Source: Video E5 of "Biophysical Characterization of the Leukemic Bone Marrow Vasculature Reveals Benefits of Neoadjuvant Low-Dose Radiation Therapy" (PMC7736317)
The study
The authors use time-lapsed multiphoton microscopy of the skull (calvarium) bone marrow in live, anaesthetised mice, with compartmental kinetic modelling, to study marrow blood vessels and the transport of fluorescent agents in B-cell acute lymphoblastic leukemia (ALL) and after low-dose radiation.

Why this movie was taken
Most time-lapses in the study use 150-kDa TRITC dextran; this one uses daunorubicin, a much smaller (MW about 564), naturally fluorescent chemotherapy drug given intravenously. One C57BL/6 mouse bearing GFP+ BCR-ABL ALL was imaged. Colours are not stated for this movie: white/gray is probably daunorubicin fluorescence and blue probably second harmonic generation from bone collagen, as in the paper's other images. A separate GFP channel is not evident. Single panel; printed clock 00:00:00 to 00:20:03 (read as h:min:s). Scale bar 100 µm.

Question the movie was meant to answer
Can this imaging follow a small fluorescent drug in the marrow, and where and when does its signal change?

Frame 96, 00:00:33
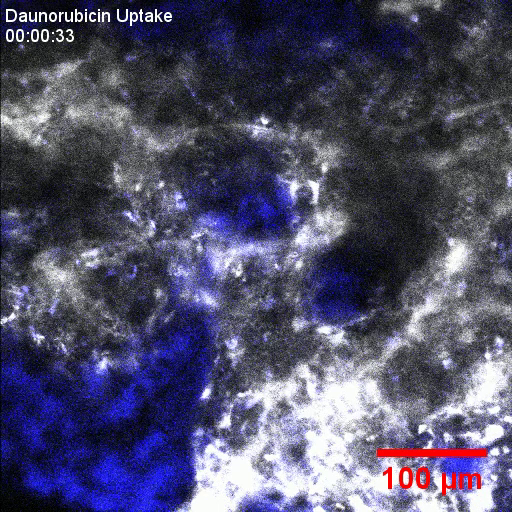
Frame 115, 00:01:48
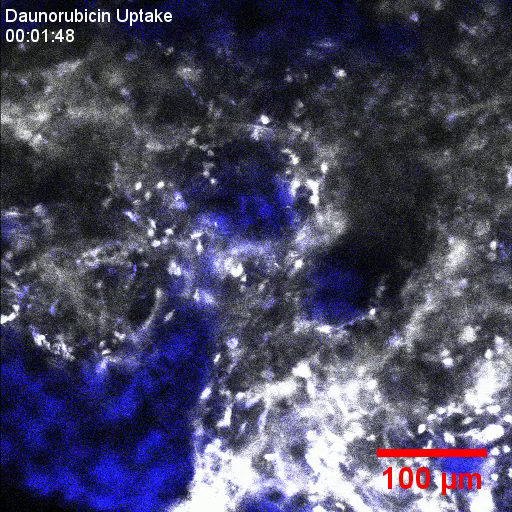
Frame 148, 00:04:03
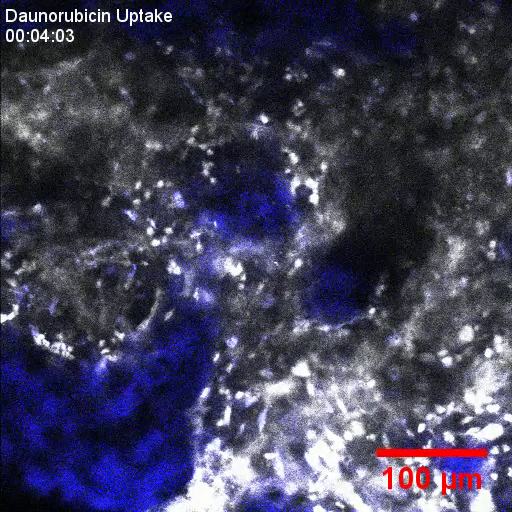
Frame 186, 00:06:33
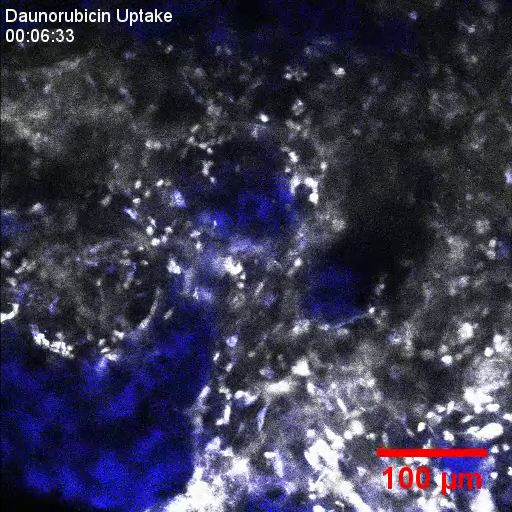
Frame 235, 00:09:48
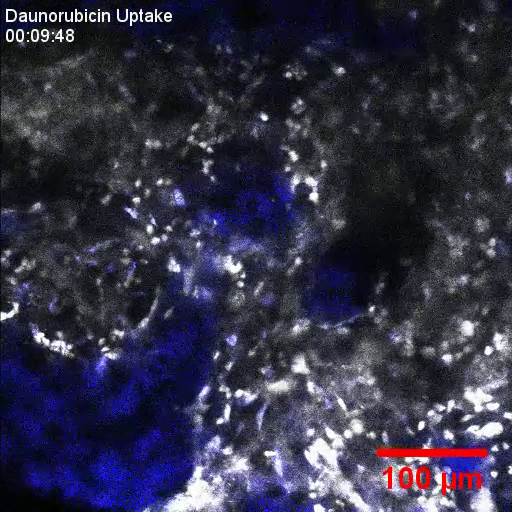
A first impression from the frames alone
Only a sparse subset of marrow structures becomes individually bright, although drug haze reaches most of the tissue. Seen: from about 18-33 s haze fills most marrow, yet the lasting stores are scattered compact bodies with wide dim gaps between them. Established: marrow is densely packed with nucleated cells, and daunorubicin crosses membranes and binds DNA, so simple uptake would predict a dense carpet of labelled nuclei. Inference: the bright bodies may be a special population, such as endothelial, perivascular or phagocytic cells, cells with large acidic compartments, or damaged cells. The dim majority may expel the drug or hold it quenched on DNA. If quenching dominates, the brightest cells need not hold the most drug.

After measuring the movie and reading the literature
A few marrow bodies keep most drug glow
In one leukaemic mouse, a minority of scattered marrow bodies stays much brighter than the rest after a glowing chemotherapy drug floods the tissue, but averaging frames reveals many dim bodies between them, and the movie cannot say which cells the bright ones are.

Daunorubicin enters cells and binds DNA, so the first reader expected a dense carpet of labelled nuclei and saw scattered bright bodies. The deciding tests, a nuclear dye, cell markers or lifetime imaging, cannot be run on this file, and no other movie opened has daunorubicin. Everything below is one field in one mouse.

The drug reaches nearly all marrow: by 18 s, 98% of marrow pixels have risen. The bodies are real. In averaged late images I find 582, of which 419 stand clearly above local background, at 13 times the density of the same detections in bone. The file's 388 frames hold 82 distinct images.

The gaps between bright bodies are not empty. Averaging and a logarithmic grey scale show dim, cell-sized bodies there. How close this comes to a full carpet I cannot say. A packed sheet of GFP+ leukaemia cells in mmc6 gave more bodies than this field at every cutoff up to 30%, but at the permissive cutoff bone scores nearly as high as marrow, and the sheet is a single noisy frame.

What survives is inequality. The brightest quarter of bodies carries 63% of summed contrast, against 43% in the leukaemia sheet. Bodies picked at 3-5 min kept 79% (top 100), 59% (next 150) and 46% (rest) of their signal to the end. Part of this fading is optical: bone collagen signal, which holds no drug, halves. The brightness distribution is broad; mixture fits mildly favour two or three groups, so a hidden subgroup remains possible.

The cause is untested. The better-supplied lower half has four times the bright bodies with nearly the same total, yet supply predicts individual contrast weakly (rho 0.34). About 25 of the top 150 bodies, and 38 of the next 150, coincide with bodies fluorescent before injection, four to eight times chance, though my alignment maximised matches; the authors did not subtract such cells here. About 61 of the top 150 lie on early-filled vessels, 41% against 30% of marrow, untested for significance. Efflux, quenching and cell death remain open.

The source defines its 'cellular compartment' by hand-picking such late signal, and Fig. 5B shows near-continuous drug at 20 min in an irradiated mouse, differently processed. Fig. E3's images were unavailable. Uneven anthracycline per cell is known in tumours. The useful caution, an inference, is that curves from hand-picked bright bodies may describe the bright tail rather than the average cell.

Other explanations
1) A special cell population is the main cause, about 30%. For: bodies already fluorescent before injection lie at about 25 of the top 150, 38 of the next 150 and 32 of the other 282 (16.7%, 25.3%, 11.3%) vs 3-4% by chance; the authors say autofluorescence was not subtracted in this time-lapse. About 61 of the top 150 (41%) lie on early-filled vessel area vs 30% of marrow, no significance test. Against: about 125 of the top 150 have no match, and the very brightest match less often than the next tier; the shift used for matching was chosen to maximise matches, which inflates overlap, while the focus change between early and late images lowers it; bone-edge enrichment is negligible (13% vs 11%).
2) Autofluorescence alone, <5%: the top-100 median rises 12 to 224 after injection.
3) Efflux or DNA quenching in dim bodies, about 10%: untested; no lifetime, inhibitor or extracted drug.
4) Optical fading: bone collagen signal falls 93 to 44, so part of the dimming is not drug loss. It cannot by itself make bright and dim differ (20 min/33 s raw: 1.12 top 100, 0.31 gaps), but the bone region may not represent marrow optics. The 1.12 is from bodies chosen late and is biased up; chosen at 3-5 min the top 100 keep 0.79, next 150 0.59, rest 0.46.
5) Dead or dying cells: not testable.

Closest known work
Nearest opened: PMC6037736 (passages): doxorubicin-chromatin binding varies widely between nuclei in living mouse tumours, with occasional patches of greater binding. Same: uneven anthracycline per cell in vivo. Differs: tumour, lifetime readout, hours. PMC2770566 (passages): doxorubicin falls with distance from vessels 10 min after dosing in tumour sections and depends on P-glycoprotein; same candidate causes, fixed tumours. PMC7736317 (source, passages): a cellular daunorubicin compartment in this very movie. PMC4711745 (search opening only, not opened): tumour macrophages as a depot for a nanoparticle drug. Left as new: only the measured brightness inequality and unequal retention in one marrow field over 20 min. Ten or fewer searches do not establish absence from print.

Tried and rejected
'Gaps are empty'. Bone-surface enrichment of the brightest bodies. Autofluorescence alone. Saturation. Supply alone. Uniform optical loss as sole cause of the bright/dim difference. Dropped from my first draft: 'about three quarters of a packed sheet is detectable', because bone scores nearly as high at that cutoff, and 'no two-population split', because BIC mildly favours more than one component. A check returned nothing and was repeated as a check.

